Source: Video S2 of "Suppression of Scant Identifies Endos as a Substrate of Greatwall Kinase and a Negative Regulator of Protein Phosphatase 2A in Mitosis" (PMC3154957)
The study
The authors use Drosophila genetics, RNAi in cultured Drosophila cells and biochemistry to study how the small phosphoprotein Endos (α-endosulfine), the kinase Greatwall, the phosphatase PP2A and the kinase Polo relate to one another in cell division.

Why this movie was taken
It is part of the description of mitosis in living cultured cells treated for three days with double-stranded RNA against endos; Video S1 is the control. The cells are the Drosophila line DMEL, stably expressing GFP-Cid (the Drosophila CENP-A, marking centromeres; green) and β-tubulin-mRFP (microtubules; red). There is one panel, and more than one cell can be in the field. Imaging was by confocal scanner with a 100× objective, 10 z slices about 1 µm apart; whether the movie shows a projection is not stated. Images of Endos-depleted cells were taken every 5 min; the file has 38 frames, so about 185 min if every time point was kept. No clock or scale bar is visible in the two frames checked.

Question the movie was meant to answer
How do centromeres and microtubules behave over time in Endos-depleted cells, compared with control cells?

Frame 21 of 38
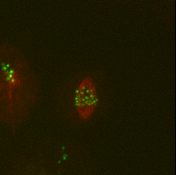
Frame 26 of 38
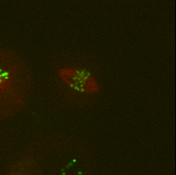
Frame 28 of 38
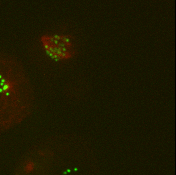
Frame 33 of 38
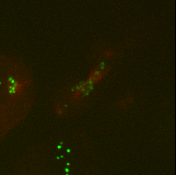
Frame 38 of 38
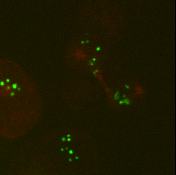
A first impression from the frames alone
Poles separate while most centromeres stay in the middle, reversing the usual anaphase order. Seen: the near-metaphase spindle (frames 29-30) lengthens and thins steadily through frame 34. Most centromeres string out along the middle and only clear it in frames 34-36. The left-hand cell in the same field goes from one centromere field to two well-separated sets within one interval (frames 4-5). Established: scattered chromosomes on elongated spindles have been reported after endos or Greatwall RNAi, so the end state is not new. The order in time within one cell is the less explained part. Inference: excess PP2A-B55 may dephosphorylate spindle-elongation substrates before cohesin is cleaved, so anaphase B starts without anaphase A. Cohesion fatigue after a long wait, or loss of kinetochore-fibre grip, could look alike.

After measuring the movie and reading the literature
Spindle stretches before chromosomes leave its middle
In one of one Endos-depleted fly cells followed through division, the spindle stretched by at least a third over about 15 minutes before its chromosomes left the middle, an event the source paper already shows and describes as an attempted anaphase with scattered chromosomes.

What cannot be tested comes first. One depleted cell was followed, so repeat is untestable. Cyclin B, cohesin and phosphatase activity were not imaged in it, and its sister centromeres are not resolved. The cause is therefore inference.

Biology. In normal S2 cells chromatid movement starts together with spindle elongation in 60% of cells and before it in the rest (PMC3080273). The claim is that an Endos-depleted cell elongates first.

What is seen, 1 of 1 depleted cell. From frame 29 to 32 (15 min) the spindle goes from about 43 px to 59 px by its tubulin bundle (54-72 by threshold) or 69 px by its tips, and thins from 23 to 16 px, while 69-89% of centromere signal stays in the central third. The centre clears only at frame 34. In the control cell a gap is already present at about 1.06 times the metaphase length, and the centre is empty one 2-min step later. The left neighbour also clears in one interval. The difference is real for these cells.

What goes against the first reading. The bundle does not lengthen through frame 34: it shortens to about 45 px at frames 33-34, and only centrosome-like foci outside it keep moving apart. Centromeres do not simply stay put: their axial spread doubles over frames 29-32. The spindle was as long at frame 9. The plate was never tight. A delayed, unequal separation and a midzone-like bundle follow. The left neighbour, in the same depleted dish, was normal. 'Reversal' is too strong; 'delayed and untidy' fits.

Explanation. The authors propose over-active PP2A-B55 acting on Cdk1 substrates despite high cyclin B. Their fixed cells keep cyclin B and MEI-S332 on long spindles, and Tws co-depletion suppresses scattering and lagging. I find this likeliest. Ordinary late anaphase with badly attached, lagging chromosomes is the main rival; cohesion fatigue (PMC3149067) is weaker.

Source paper. The text says centromeres became scattered 'as the spindle eventually began to elongate in what appeared to be an attempted anaphase', citing this movie. Figure 2B prints this cell at 135 and 145 min, our frames 32 and 34. The Discussion gives the mechanism the first reader inferred; Figure 5 draws the pathway without timing.

Verdict. Partly confirmed, already shown and explained in the source. What is left as new is a measured time course of one cell.

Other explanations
1) Late anaphase with lagging, merotelic or poorly attached chromosomes (about 22%): cyclin B loss starts both parts, bad attachments hold centromeres back. For: incomplete congression, gradual spread, unequal sets, 69% of telophases lagging/bridged in Fig S4C. Against: retained cyclin B and MEI-S332 in similar fixed cells; untested in this cell. 2) Cohesion fatigue after a long wait (about 10%): scattering with partial cohesion loss in human cells (PMC3149067). For: about 130 min prometaphase. Against: scatter coincides with elongation, followed by a midzone and partition. Spot counts cannot decide. 3) Geometry, return to prometaphase length, or centrosome detachment as the whole cause (about 8%): foci leave the bundle after frame 32 and the bundle shortens; frame 9 was equally long; the spindle tilts at frame 28. Against: simultaneous thinning and lengthening over frames 29-32 from a stable 41-43 px in-plane length at frames 25-29. 4) Cell-to-cell chance or light damage: cannot be excluded with one cell, though the paper's fixed cells show the same state.

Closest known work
Nearest: PMC3154957 (opened; source): same cell, same event, same mechanism proposed; left over is only a measured time course of one cell. Its reference 2 reported conjoined chromatids on spindles elongated as in anaphase B after Greatwall depletion; known only as cited there, original not opened. PMC3080273 (opened by passages): untreated S2 cells, chromosome-to-pole movement simultaneous with elongation in 60% and earlier in the rest; elongation first is outside that series, but 'anaphase A first' is not the usual rule in these cells. PMC3149067 (opened by passages): scattering after prolonged metaphase in human cells with partial cohesion loss; similar look, different context. PMC5025047 (opened by passages): Mastl-null mouse cells progress with misaligned chromosomes and bridges; same pathway, different species. PMC2525683 (opened by passages): TOPO II depletion in S2 cells, sister non-disjunction; similar unequal outcome, different cause. PMC3584997 (search opening only): yeast spindle elongation timed separately from cohesion loss.

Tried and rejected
Elongation through frame 34: rejected for the microtubule bundle, which shortens after frame 32. My first reading leaned on hand-placed centrosome foci; now narrowed. Spot counting to see sisters split: too blurred, no trend. Third cell as an internal control: single frame only. Checked repeated frames, dimming and tilt. Tests that cannot be run here: cyclin B, cohesin and Tws rescue in live cells, more depleted cells, true 3D distances. Ten searches gave no separate paper with this time course; the 2007 Greatwall/Scant paper was not found.

